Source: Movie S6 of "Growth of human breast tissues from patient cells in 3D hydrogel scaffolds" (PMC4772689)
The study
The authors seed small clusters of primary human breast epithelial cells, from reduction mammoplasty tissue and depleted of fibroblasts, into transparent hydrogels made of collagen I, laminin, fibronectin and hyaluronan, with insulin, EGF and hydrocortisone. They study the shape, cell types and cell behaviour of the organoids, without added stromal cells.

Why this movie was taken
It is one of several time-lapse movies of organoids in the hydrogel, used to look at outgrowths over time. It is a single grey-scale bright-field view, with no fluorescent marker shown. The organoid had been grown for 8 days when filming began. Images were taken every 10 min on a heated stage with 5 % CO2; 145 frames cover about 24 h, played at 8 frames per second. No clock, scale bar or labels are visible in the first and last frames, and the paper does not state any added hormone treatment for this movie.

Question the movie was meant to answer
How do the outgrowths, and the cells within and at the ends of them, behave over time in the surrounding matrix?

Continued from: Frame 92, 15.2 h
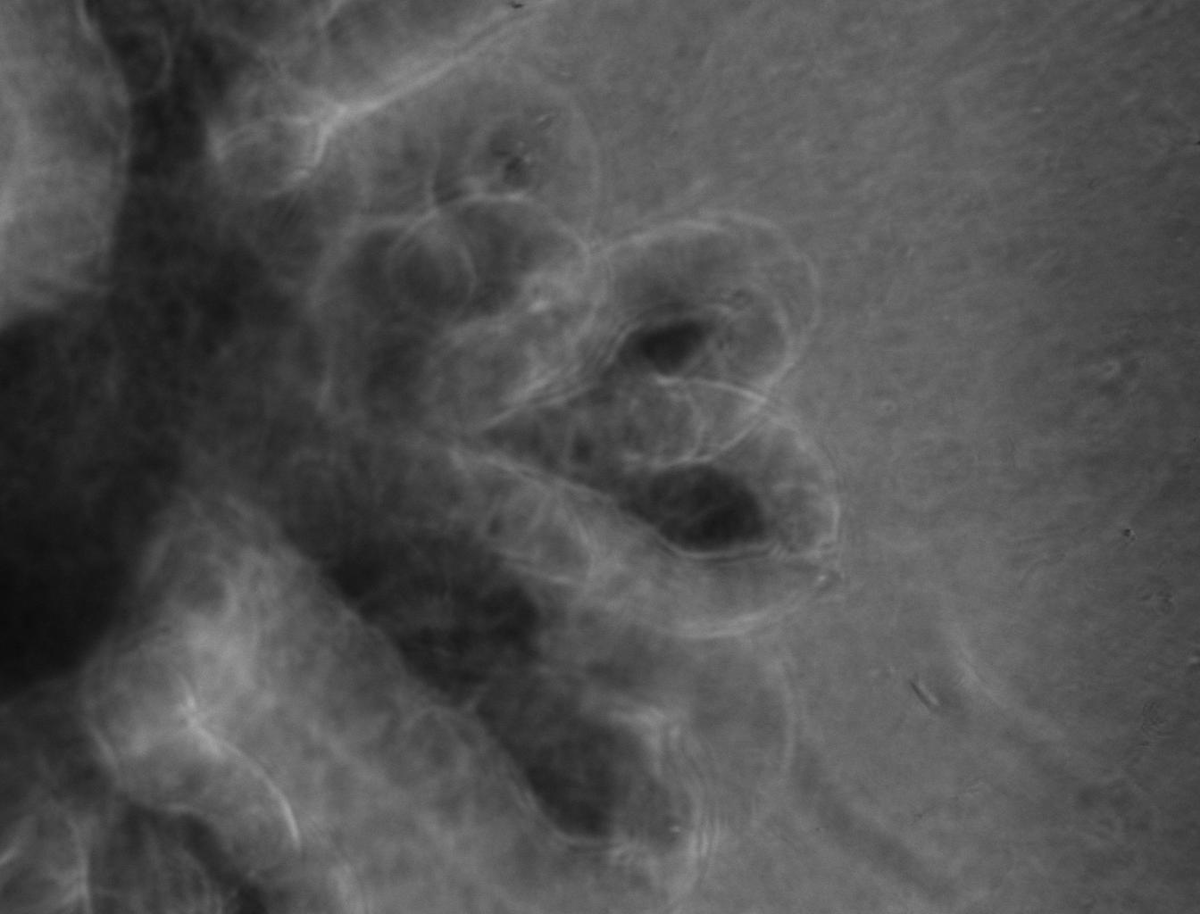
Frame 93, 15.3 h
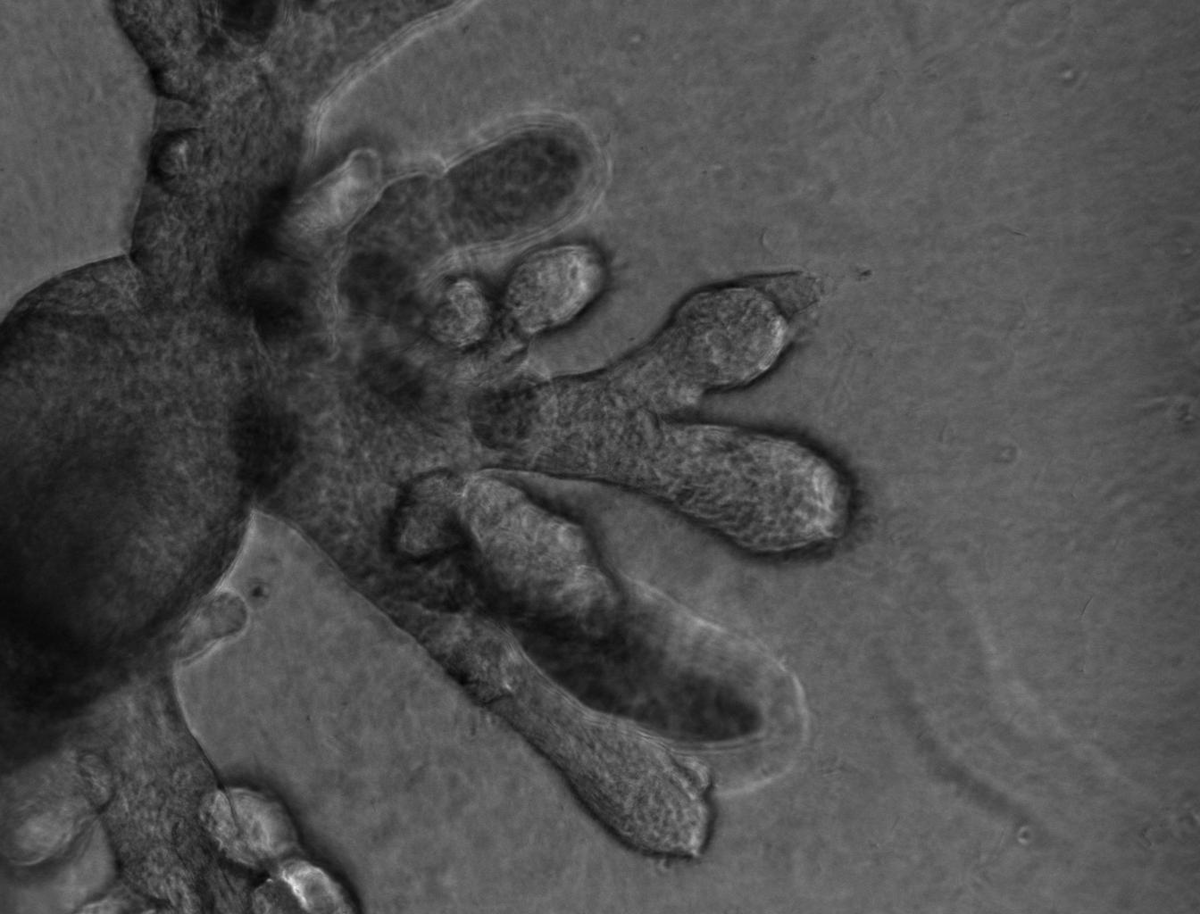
The organoid's real architecture becomes readable again because the focus was reset; a change this large within ten minutes cannot be growth. The fair comparison is with 0 h. The forked outgrowth still has two club-shaped, cohesive buds and the lower bud is no longer than before, but the buds splay about a fifth farther apart at their tips. Near the body, the broad circle resolves into small separate buds, and a straight-sided finger there is now a round knob on a thin neck. Cells have probably repacked it, although depth differences could contribute.

The upper bud carries a tapered, ragged sheet reaching into the matrix, about twice as far beyond the rounded bud as the point did at 0 h. The authors' companion Movie S2 of the same organoid marks this tip as a leader cell, and in other human mammary organoids a few tip cells with filopodia-like protrusions lead each branch (PMC8115695). The lower bud ends smoothly, so its corner attachment is not supported. The earlier domes and lens-shaped outline were mostly blurred halos; the lobe beside the lowest finger is a genuine branch at another depth.

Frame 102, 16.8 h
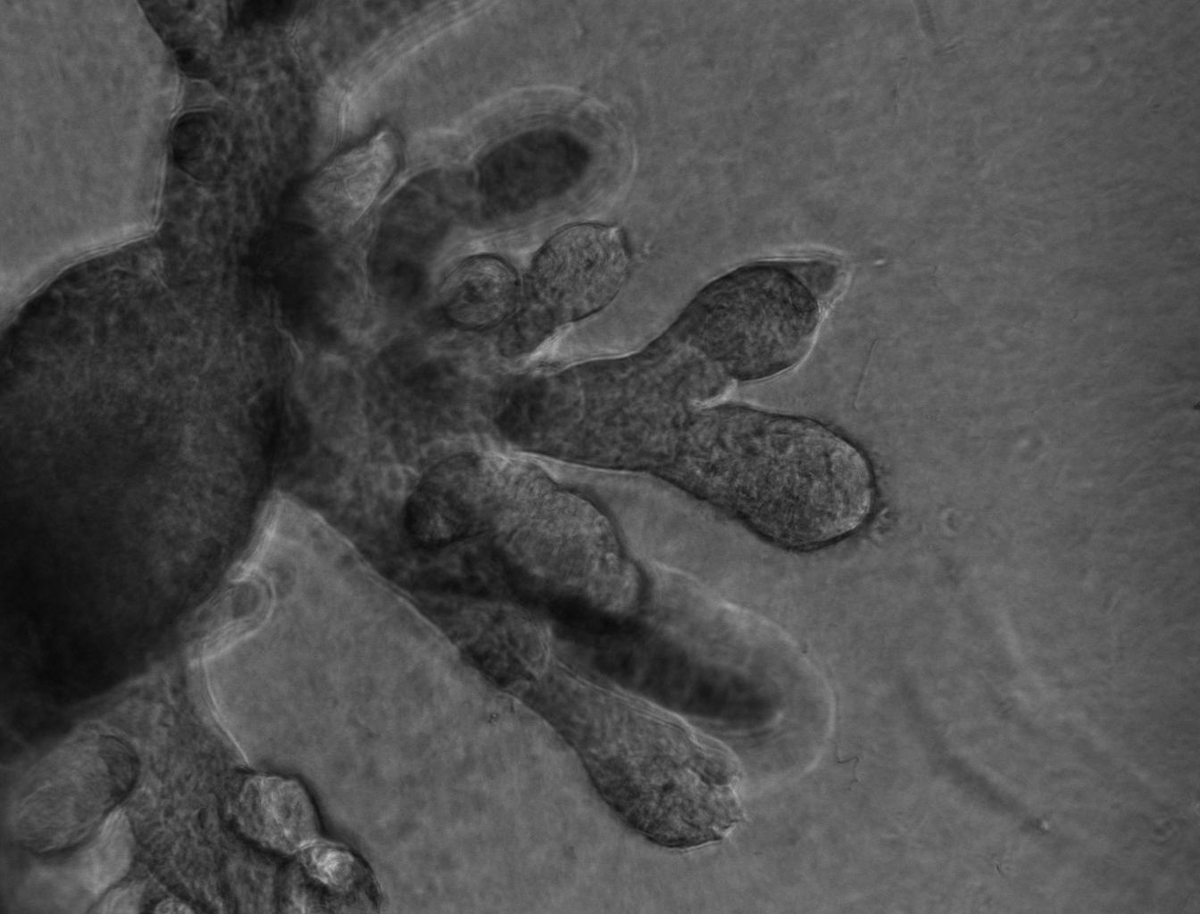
Cells inside the lower bud circulate while the organoid keeps its branch lengths and forked shape. The bud's outer flank moves toward the base relative to the flank facing its sister, slipping by roughly 3–8 % of the bud's width each hour, while the stalk's two sides move together. The lowest finger and middle finger show weaker slips. The fork, its tips and the trunk shift together, so this streaming is not turned into elongation. Collective rotation and back-and-forth migration are known in other human mammary organoids (PMC10903482).

The tapered extension on the upper bud stays throughout. Its ragged edge gradually reads as a smooth, pointed cap, partly because focus is drifting again; a few cells stably spread into the matrix would explain its persistence. The lowest finger's angular end looks rounder by about 15.7 h, then carries small irregular points from 16 h, probably from surface cells protruding. Fine irregular material also lies just outside the lower bud's outer corner, so I dismissed a persistent contact there too firmly; cell processes, pulled matrix and debris all remain possible. No division is resolved.

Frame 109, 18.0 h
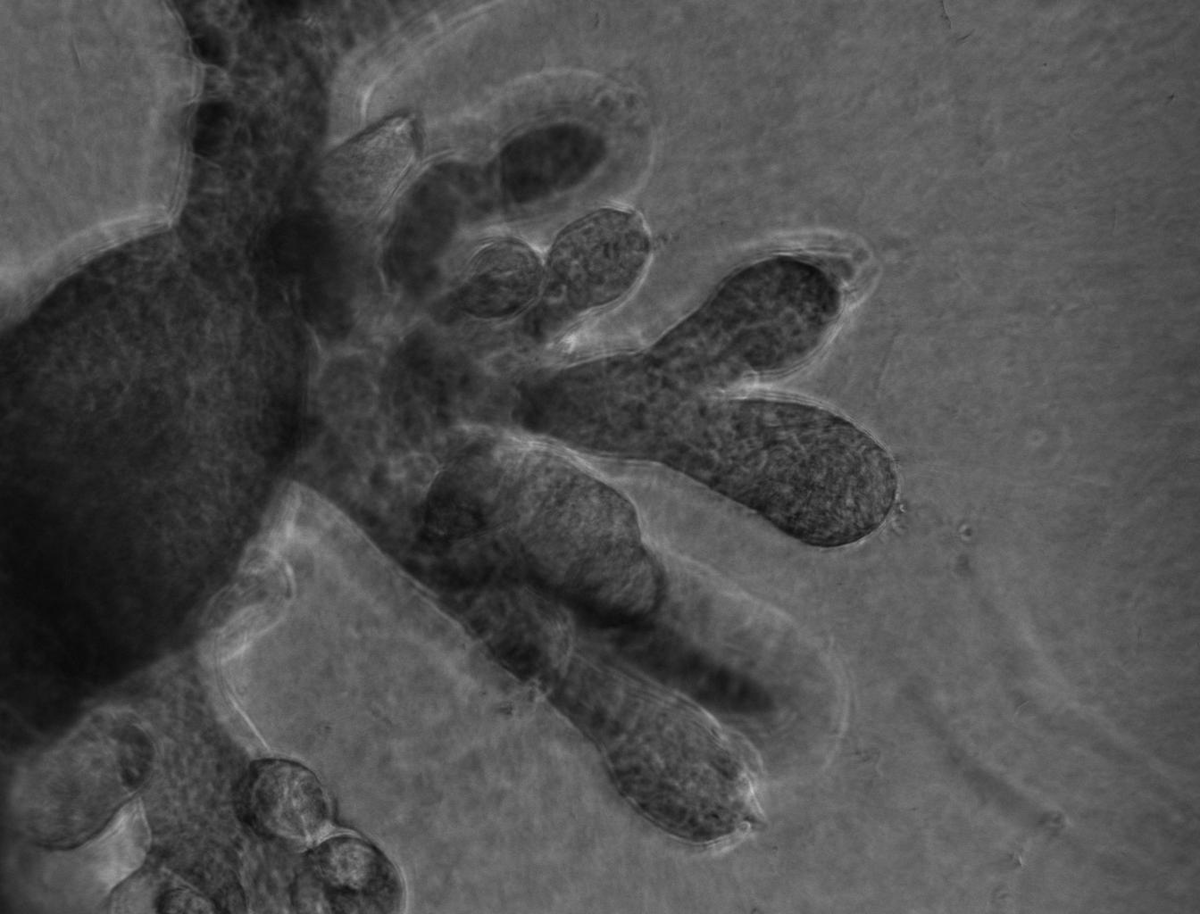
The outgrowths again keep their length and forked shape, with the tips, stalk and main body shifting by nearly the same amount, while cells in the lower bud go on circulating. Its sister-facing flank still slips tipward past its outer flank, by about 5 % of the bud's width per hour, and the upper bud begins a weaker slip, its outer flank moving tipward. The epithelium is rearranging within its own outline rather than pushing into the gel.

In the lowest finger, several irregular end points give way, by about 17.3 h, to a rounded tip with one small point at its outer corner, which remains to 18 h. Surface cells may have tightened their contacts while one cell, or a small group, stays extended, although focus is still drifting. The fine material outside the lower bud travels with its smooth edge, so it is attached to the bud or caught in nearby matrix, but is not identified as cell processes. The upper bud keeps its tapered cap. The broad lobe between these outgrowths gains a shallow notch; cell repacking or another optical section could cause this, so it is not yet a new branch.

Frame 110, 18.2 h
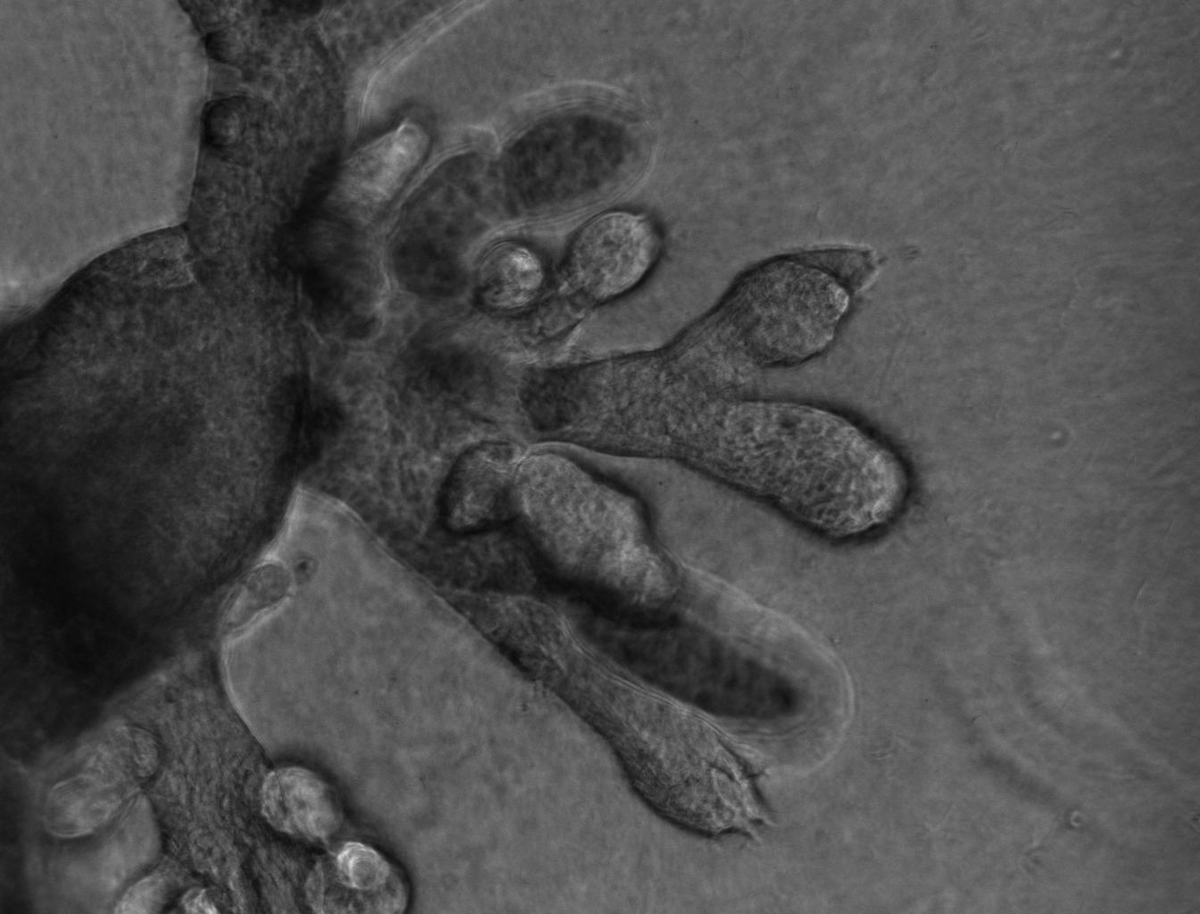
The organoid did not remodel in these ten minutes; focus was reset again, as at 15.3 h, and the epithelium's form is readable once more. The forked outgrowth keeps its two club-shaped buds and shows no clear tip advance beyond the shift shared with the gel.

The upper bud still carries its tapered, ragged sheet at the outer corner, about as long as at the last reset three hours earlier, and a narrow band of open gel still separates it from a small dark speck in the matrix ahead. This is good evidence for a stable extension, probably a few cells spread into and gripping the matrix, though cell type and adhesion are not shown. The lower bud remains broad and smooth-ended with tightly packed cells, so neighbouring tips on one stalk differ in how they meet the gel.

The lowest finger ends in several fine, pointed processes, so my 18.0 h reading of tightening to a single point was mostly defocus. At the previous reset this end was squarer, with at most tiny points, so these processes have probably lengthened since. They may be leading cells pulling on collagen, without visible elongation. The broad lobe's uneven outline persists, with a small separate bud beside its base.

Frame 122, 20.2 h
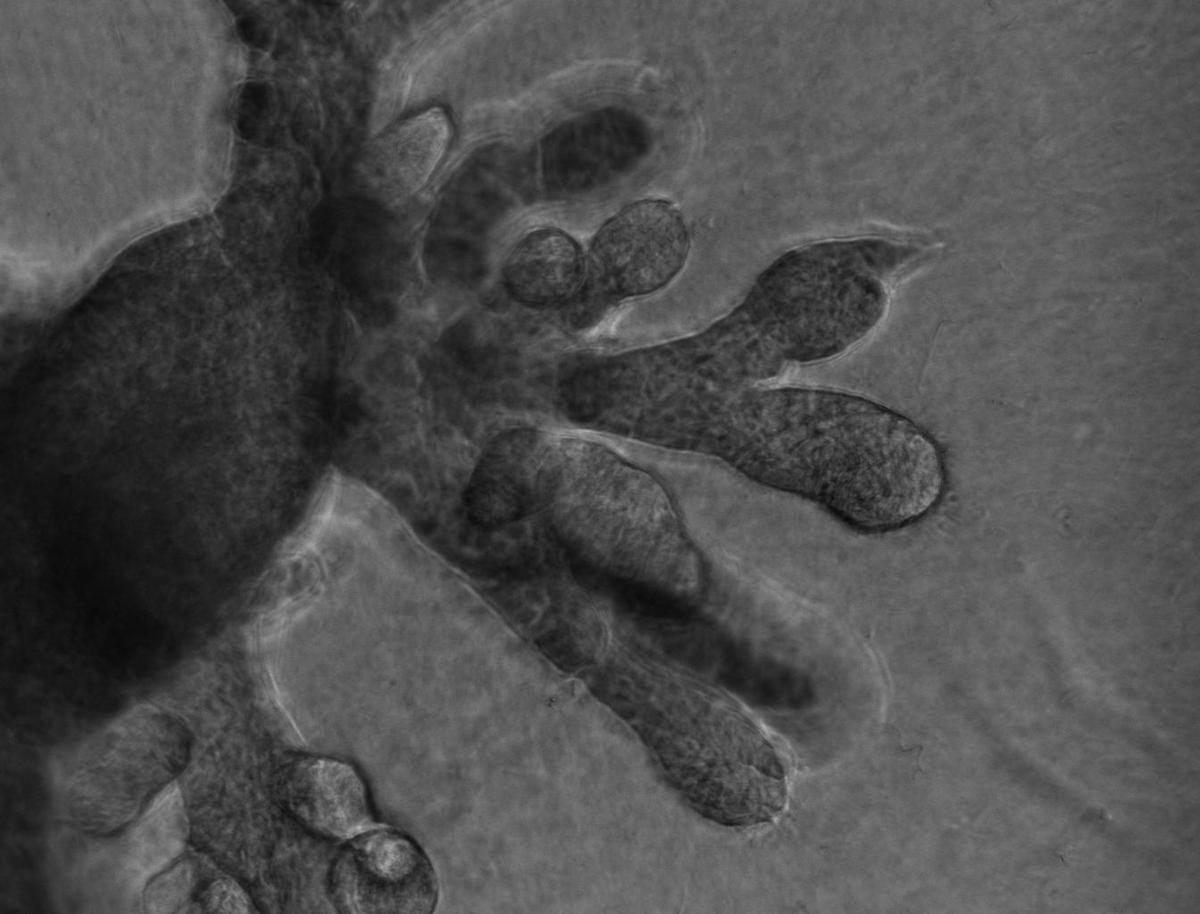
Cells now circulate in several buds at once, and the upper bud's leading tip sends out a fine process, while the branches still gain no length. In the lower bud the sister-facing flank streams tipward past the outer flank; the upper bud and lowest finger show similar slips and the middle finger an opposite one, at roughly 5–10 % of bud width per hour. The stalk's sides move together, and the opposite directions argue against a focus artefact. Each bud's cells probably migrate collectively within a fixed outline.

The upper bud's tapered sheet draws out into a finer point. The band of gel between it and a small speck ahead narrows from about 18.5 h, and the process reaches the speck by about 19.3 h. The authors' companion Movie S2 shows the same extension in another focal plane, so it is probably real protrusion rather than focus alone. Hair-like projections at the lower bud's outer edge stay with it; they could be fine cell processes or pulled fibres. The lowest finger's spiky end looks blunter and the broad lobe loses its knobbly contour as focus drifts, so retraction is not established. No division is resolved.

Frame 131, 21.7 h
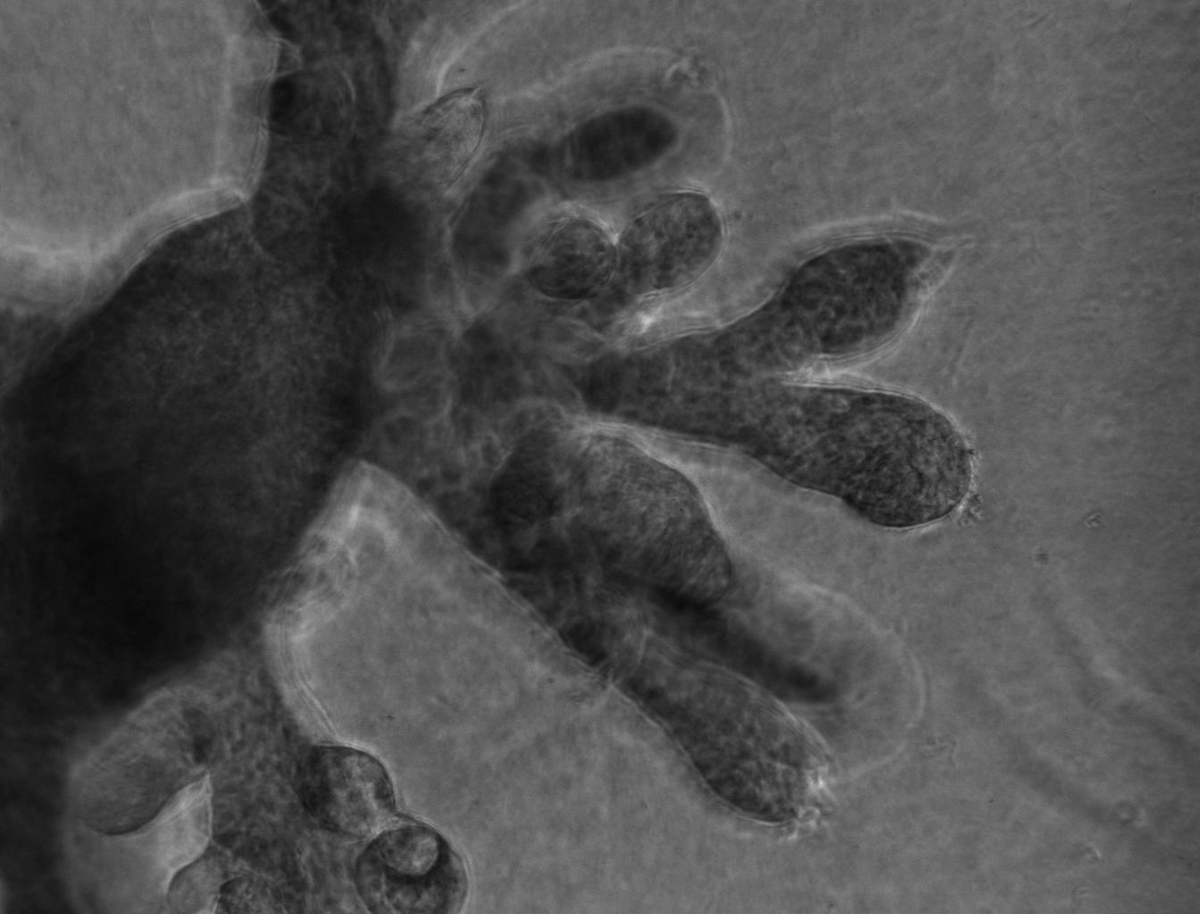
Circulation slows in most buds while the organoid keeps its branch lengths. In the lower bud, lowest finger and middle finger, the slip between opposite flanks falls to a small fraction of its earlier rate by about 21 h; the upper bud's cells still stream, with the outer flank tipward. These bouts end at different times, so each bud seems to act on its own. The fork, main body and gel marks all shift together, so the buds are not advancing.

The upper bud's fine process still spans the gap to the speck ahead at 20–21 h, although its edge blurs. The lowest finger's blunt end again shows irregular bright points from about 21 h, which suggests that its surface processes mostly moved in and out of focus. Hair-like material at the lower bud's outer edge gathers visually into a small tuft at its lower corner, travelling with the bud; cells gripping or pulling matrix there is plausible, but trapped debris is not excluded. Fine wisps along the flank of the lowest finger become easier to see, so contact with the gel may not be limited to tips. No division is resolved.

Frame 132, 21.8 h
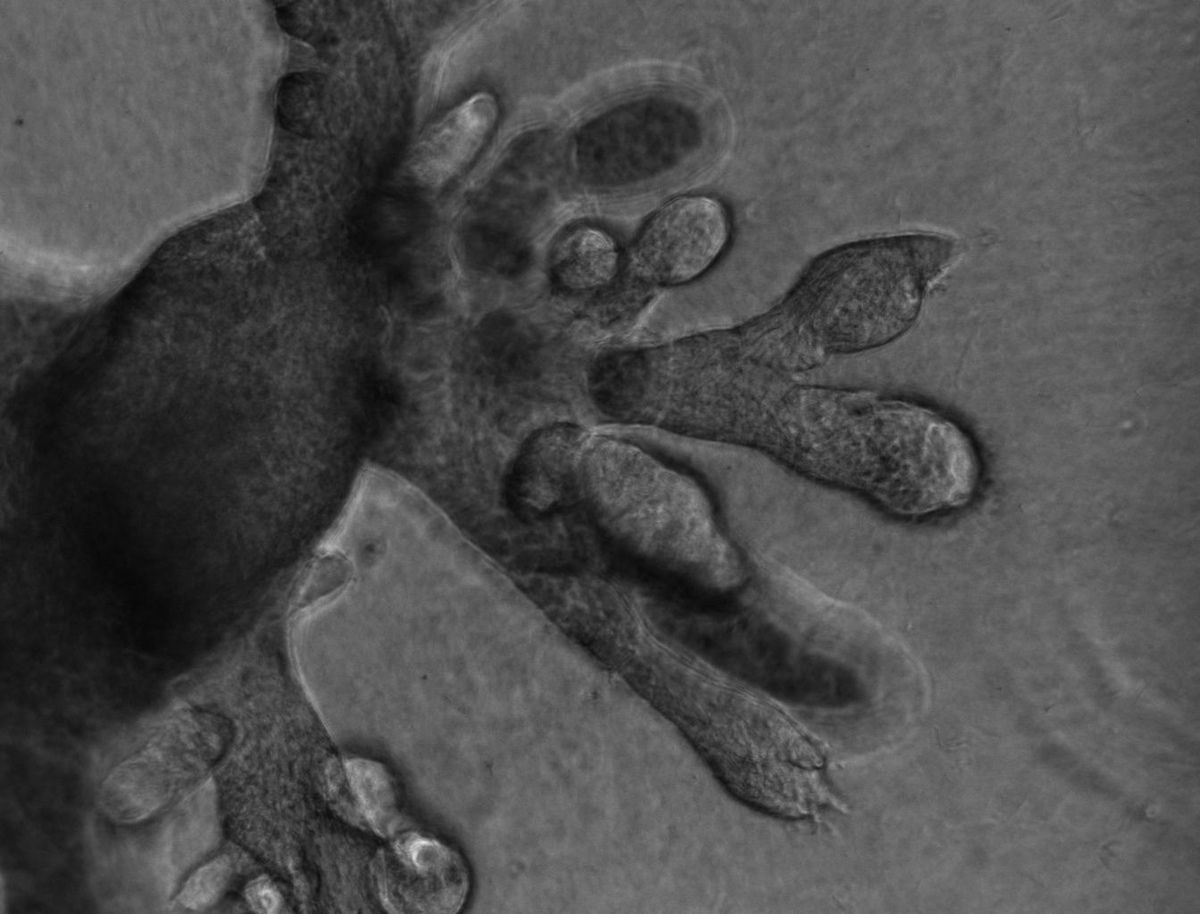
The epithelium did not remodel in these ten minutes: focus was reset for a third time, so the fair comparison is with 18.2 h and 15.3 h. The fork still has two cohesive, club-shaped buds, with no resolved elongation.

The upper bud's tapered sheet is present at all three resets, about 6.5 hours apart, which strongly supports a stable base, probably a few spread cells anchored in matrix. Only a faint strand now joins its tip to the speck ahead, so the fine process in front of that base is either thinning or lies at another depth. The sheet's lower edge is ragged, and the rounded bud sits behind it as a distinct mass. Fine lengthwise lines cross this bud's neck; they could be elongated cells, perhaps basal ones, or surface folds.

The lowest finger again ends in splayed, pointed processes, as at 18.2 h, so its blunter end at 20.2 h was mainly defocus. These cells probably grip or pull on collagen without carrying the finger forward. The lower bud's tuft is no longer distinct, so it probably lies at another depth and remains unidentified. No division is resolved.

